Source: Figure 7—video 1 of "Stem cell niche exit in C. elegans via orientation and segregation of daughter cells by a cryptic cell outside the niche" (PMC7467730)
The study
The authors film the distal gonad of living, lightly anaesthetised adult C. elegans hermaphrodites to ask how germ cells relate to two somatic neighbours: the distal tip cell (DTC, the stem cell niche) and Sh1, the first pair of gonadal sheath cells. They also test the role of actin regulators in Sh1.

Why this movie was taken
To follow an Arp2/3 subunit, ARX-2, together with Sh1 and germ cells at the DTC-Sh1 border. No RNAi. Cyan shows two markers: mKate2::INX-8 (Sh1 membrane, irregular shapes) and H2B::mCherry (germ cell nuclei, round, or condensed in mitosis). Yellow is endogenously tagged ARX-2::GFP. The DTC has no separate marker of its own. The arrowhead points to the focal dividing germ cell, near the bottom. Single panel; each frame is a maximum projection of 0.25 µm confocal slices through the superficial 5 µm. One image every 5 min; 1000x; no printed clock or scale bar.

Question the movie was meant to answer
Where is ARX-2::GFP over time, and what, if anything, do it and Sh1 do around the focal germ cell?

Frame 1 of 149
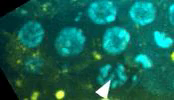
In the distal gonad of the adult worm, mitotic germ cells lie beneath two somatic partners. The DTC caps the tip and, from other work, keeps germ cells stem-like through Notch signalling, while Sh1 covers the germ cells proximal to it and couples to them through innexin gap junctions such as INX-8. ARX-2 is a subunit of Arp2/3, which nucleates branched actin, the type of network that pushes out membrane protrusions. The movie asks whether ARX-2 gathers in Sh1 near a dividing germ cell at the DTC-Sh1 border, and whether Sh1 moves or reshapes there.

Most germ cells are now in interphase, with large round H2B nuclei. The focal cell has entered mitosis: its chromatin is condensed into separate clumps, which fits late prophase or prometaphase. Just proximal, two compact, curved chromatin masses are probably sister sets of another cell in late anaphase or telophase. Sh1's INX-8 appears as a faint haze, stronger proximally, so its edge probably lies near the focal cell but is not sharply resolved. ARX-2 is diffuse and granular at the tip, probably in the DTC, with scattered puncta elsewhere; the brightest round spots could be autofluorescent granules. No clear ARX-2 enrichment surrounds the focal cell yet.

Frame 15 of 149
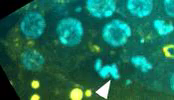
The focal germ cell is gathering its chromosomes during prometaphase. Its separate H2B clumps have drawn into one compact, crooked mass with an arm still off to one side, so alignment looks incomplete. Spindle microtubules are probably pulling the chromosomes together, though no spindle marker is present.

The neighbouring pair of sister chromatin sets has moved clearly farther apart, which supports the late-anaphase reading. Both sets have lost their smooth crescent outline and become lumpier, as expected when chromatin begins to loosen in telophase. Between them a compact spot has appeared that carries both the mKate2/mCherry signal and ARX-2, with faint granular ARX-2 beside it. Sh1 membrane with INX-8 and branched actin at the division site would fit, but so would membrane lying above the pair in the projection.

ARX-2 still does not outline the focal cell. Its most intense signals, the round bodies along the gonad's edge and a ring-like one proximally, are probably vesicles or autofluorescent granules. Sh1's INX-8 haze still ends just proximal to the focal cell, with no advance; a single small spot lies beside the cell's proximal flank, probably an INX-8 punctum near Sh1's edge.

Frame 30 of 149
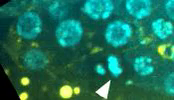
The focal germ cell is still congressing its chromosomes. Most now form a compact bar resembling a metaphase plate, but one H2B clump remains apart on the distal side. That clump is probably an unaligned chromosome or small group, which would keep the spindle checkpoint active; the sizes are too unequal to suggest anaphase. If the bar is a plate seen edge-on, the spindle lies roughly along the distal-proximal axis.

The neighbouring sister sets have swollen into rounded, lumpy nuclei, so this pair is leaving telophase as chromatin decondenses and envelopes probably reform. ARX-2 forms a somewhat larger patch between them, perhaps at the division site or in Sh1 above it.

Near the focal cell, an ARX-2 patch on the side facing the gonad's interior has become slender and pointed, and a faint strand runs proximally nearby. These could be Sh1 membrane remodelling, but INX-8 does not resolve an edge there, and ARX-2 still does not outline the focal cell.

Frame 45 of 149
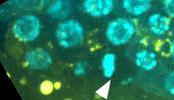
The focal germ cell has probably reached metaphase: its H2B signal now forms a straight, dense bar with no crooked arm. Anaphase has not begun, since the chromatin is still one mass, and the plate's orientation predicts separation roughly along the distal-proximal axis. The cell has spent at least about 10 min between prometaphase and this plate, longer than the average of under 6 min from spindle assembly to anaphase reported for these cells (PMC11706408). The late-aligning clump, anaesthesia or imaging stress could explain a delay.

That clump is no longer beside the plate and has probably joined it: the plate's H2B signal roughly equals that of the earlier bar and clump together. A dimmer patch about twice as far distally is probably a deeper nucleus or debris coming into view.

ARX-2 is building up most strongly between the neighbouring sister nuclei, where the small patch has become a bright clump beside the unchanged ring, with strands along the next nucleus. Near the focal cell, the slender ARX-2 patch on the gonad-interior side has given way to brighter puncta. Both could be new Arp2/3 assembly in Sh1 or vesicle traffic, and neither wraps the dividing cell. Sh1's INX-8 haze ends just proximal to the focal cell; small INX-8-like spots lie near its edge, with no clear sheet advance yet.

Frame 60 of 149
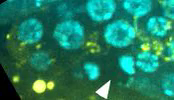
The focal germ cell has split its chromosomes. The single plate is now two compact H2B masses separated along the distal-proximal axis, as its orientation predicted. Cohesin cleavage and spindle pulling presumably drove this, and no intermediate was captured, so anaphase was fast relative to the sampling. Both sets are still dense, which fits late anaphase or early telophase. The proximal set now abuts one of the earlier sister nuclei, which keeps expanding as its chromatin decondenses. A dim H2B patch remains just outside the distal set and probably lies deeper, in another cell.

Sh1 appears to be spreading along the focal cell. Its INX-8 haze, which ended proximal to the cell, now brightens along the outer flank of the proximal chromosome set and tapers distally. Neighbouring nuclei have not shifted distally, which favours Sh1 growth, though a slight roll of the gonad could also bring the sheath into view. The signal does not enter the space between the daughters.

ARX-2 puncta on the gonad-interior side have rearranged into a looped cluster, with a faint wisp extending proximally. Between the neighbouring sister nuclei ARX-2 has risen further into two granular clumps, beside the ring, which is still present. Branched actin in Sh1 or trafficking vesicles could produce these, but ARX-2 does not fill the gap between the focal daughters.

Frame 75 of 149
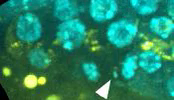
The focal germ cell is in telophase. Both daughter H2B masses have lost their dense, sharp look and become dimmer and lumpier, so the chromatin is beginning to decondense, as the neighbouring pair did earlier. They are slightly farther apart, and the dim patch beyond the distal set has nearly faded.

Sh1 continues to spread along the outer side of the proximal daughter, and its faint INX-8 tip now reaches the level of the gap between the daughters. A small spot, mostly in the shared mKate2/mCherry channel, sits in the gap nearer the proximal daughter. Spots of similar brightness lay near Sh1's edge in the preceding images, so this could be an INX-8 punctum carried forward with Sh1 membrane. A lagging chromatin fragment remains possible because H2B shares that channel. Only faint ARX-2 accompanies the spot, so Arp2/3 enrichment there is not established.

Elsewhere ARX-2 remains dynamic: the looped cluster has opened into scattered puncta, and the signal between the neighbouring sister nuclei has strengthened into a bright clump and a granular streak. The smooth round bodies shifted together without changing shape, while the germ nuclei did not follow, which favours autofluorescent granules outside the gonad.

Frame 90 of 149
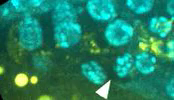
Both daughters of the focal germ cell are leaving telophase. Within about one 5-min imaging step, their H2B masses have expanded into oval, granular nuclei, as expected when chromatin decondenses and envelopes reform. The gap between them has narrowed, partly because the nuclei grew and partly because the proximal one shifted distally along with its older neighbour. That could reflect spindle disassembly or tissue movement.

The small spot between the daughters is gone as a separate object. The proximal nucleus now overlies or abuts its former position, so a lagging chromatin fragment may have been absorbed or a membrane spot hidden, and no INX-8 extension persists inside the gap. Sh1's spread along the outer side of the proximal daughter has lasted, however: a faint INX-8 edge runs from the mouth of the gap proximally and widens into the sheath. Sh1 therefore now flanks the proximal daughter but not visibly the distal one.

ARX-2 does not accumulate between the daughters. The proximal streak has gathered into bright clumps, while the gonad-interior puncta have dimmed, consistent with Arp2/3 turnover or vesicle traffic away from the division site.

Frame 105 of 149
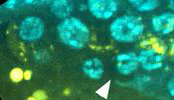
Both daughters of the focal germ cell are settling into early interphase. The distal nucleus is now round and the proximal one broader, each with separate H2B clumps around a darker centre, where a nucleolus is probably re-forming. The oval shape I noted earlier may partly have been tissue movement during the z-stack, because several distal nuclei that looked elongated then are round now.

ARX-2 on the gonad-interior side has changed from loose puncta into a thin, beaded strand running distal-proximal, close to the daughters but not between them. It could be branched actin along a Sh1 membrane fold or a germ cell border, or vesicles in a row. The proximal ARX-2 clumps have regrouped into a compact cluster beside the older sister nucleus.

INX-8 now marks a clearer line and a patch just outside the proximal daughter, probably Sh1's edge. The line holds the position Sh1 had already gained along this daughter and still ends at the mouth of the gap, so Sh1 keeps flanking the proximal daughter without visibly entering between the two.

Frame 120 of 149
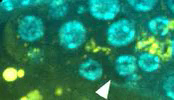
Both daughters of the focal germ cell are continuing into early interphase. The distal nucleus now has a chromatin rim around a dark centre, which fits nucleolar re-formation, and the proximal one remains lumpier. Its older neighbour also looks rounder, but several non-dividing nuclei rounded at the same imaging step, so less motion during the z-stack probably explains much of this.

ARX-2 has reorganised outside the division site and is brighter in both main places. The beaded strand on the gonad-interior side has become kinked and thicker distally, while the proximal cluster has spread into a granular network curving around the older sister nucleus. Arp2/3-rich structures in Sh1 may be remodelling there, though vesicle traffic remains possible. At the tip, discrete puncta have given way to a diffuse arc, probably in the DTC.

The INX-8 patch now lies closer to the proximal daughter, and the thinner line ahead of it still ends at the mouth of the gap. The daughters themselves moved little, so the patch shifted somewhat relative to them; local reshaping of Sh1 membrane is likely, but one step cannot show further advance. Neither INX-8 nor ARX-2 clearly fills the gap.

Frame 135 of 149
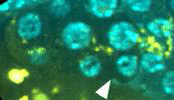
Both daughters of the focal germ cell remain in early interphase, and the proximal one has now caught up: its H2B clumps form a rim around a dark centre, as the distal daughter's already did, so nucleoli are probably re-forming in both. The older sister nucleus has moved away proximally, leaving a faint line between it and the proximal daughter. That line could be Sh1 membrane or only projected background.

Sh1's INX-8 patch no longer touches the proximal daughter, so that contact was transient reshaping. The thin INX-8 line persists outside this daughter, ending in a small spot near the mouth of the daughters' gap, so Sh1 has kept most of the ground it gained along the proximal daughter during anaphase and telophase. I see no INX-8 sheet in the gap and none flanking the distal daughter, so the two daughters now differ in their apparent contact with Sh1.

ARX-2's kinked strand has broken into separate puncta, and the proximal network has split into clumps and a curved streak. This fits Arp2/3 turnover or vesicle traffic, still outside the division site.

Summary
At the distal gonad tip, the DTC maintains germ cells as stem-like (from other work), and Sh1 contacts those lying more proximally. The movie follows one germ cell dividing near Sh1's edge. Times assume about 15 video frames per 5-min image. The focal cell condensed and gathered its chromosomes (frames 1–30, 0–10 min), probably reached metaphase (frame 45, about 15 min) after a last clump joined the plate, and had separated its chromosomes along the distal-proximal axis by frame 60 (about 20 min). Chromatin then loosened (frame 75), and both daughters had returned to early interphase with dark, probably nucleolar centres by frames 120–135 (about 40–45 min). A neighbouring pair, already in late anaphase or telophase at frame 1, went through the same exit earlier.

Sh1's INX-8 ended just proximal to the focal cell through frame 30. From about anaphase (frames 45–75) it spread along the outer side of the proximal daughter, by more than half a nuclear diameter, and stayed there to the end. ARX-2 was remodelled throughout: at the tip, on the gonad-interior side of the focal cell and, most strongly, between the neighbouring sister nuclei.

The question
Partly answered. ARX-2 forms changing puncta, strands and clusters, plausibly in Sh1, but it never outlined the focal cell or filled its division gap, where its signal stayed at background. The nearest structure, interior to the daughters, went from puncta (frame 75) to a beaded strand (105) to separate puncta (135). Sh1 itself did move: INX-8 spread to the mouth of the daughters' gap as they separated, flanking the proximal daughter but not the distal one, without visible ARX-2 enrichment at that faint edge. Germ nuclei did not drift distally with it, and Sh1 similarly spreads over one daughter in the study's separate movie of Sh1 at a dividing germ cell. A slight roll of the gonad could contribute. A spot in the gap (75) resembles earlier INX-8 spots but did not persist there. H2B and INX-8 share a channel, the projection merges depths and the DTC is unmarked, so a thin extension between the daughters could be missed.

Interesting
1. ARX-2 built up between the neighbouring sister nuclei from a small patch (frame 15) about tenfold between frames 30 and 75, and stayed high. It began next to an INX-8-like spot, and a ring-like body persisted beside it at first, so the cluster is not simply that ring. Sh1 may build branched actin between daughters well after anaphase, which for the focal pair would fall after the movie. Confidence is moderate for the build-up and low for its cell of origin. Longer movies with a separately coloured Sh1 membrane and Sh1-specific Arp2/3 loss would test it.

2. The focal cell divided along the distal-proximal axis, while its more proximal neighbour's daughters separated more across the gonad. Sh1's edge could orient nearby spindles. Two divisions cannot show a cause, and the idea is disputed: one group finds that the mKate2::INX-8 tag itself shifts Sh1 distally and that Sh1's position does not set the stem cell border (PMC9473689), while the authors' group defends the marker (PMC9467509). Measuring spindle angles in 3D against distance from Sh1, with an unrelated Sh1 marker and after Sh1 ablation, would test it.

3. The focal cell took at least about 10 min from prometaphase to its last metaphase image, against an average under 6 min (PMC11706408). The late-joining clump suggests a checkpoint delay, but anaesthesia, imaging stress or strain differences could also slow it. Faster imaging with a spindle marker would test it.

4. ARX-2 at the tip shifted from granular signal to an arc and then a cluster over a distal nucleus (frames 1, 75, 135). The DTC may remodel actin too. Confidence is low; a DTC membrane marker and DTC-only ARX-2 tagging would test it.

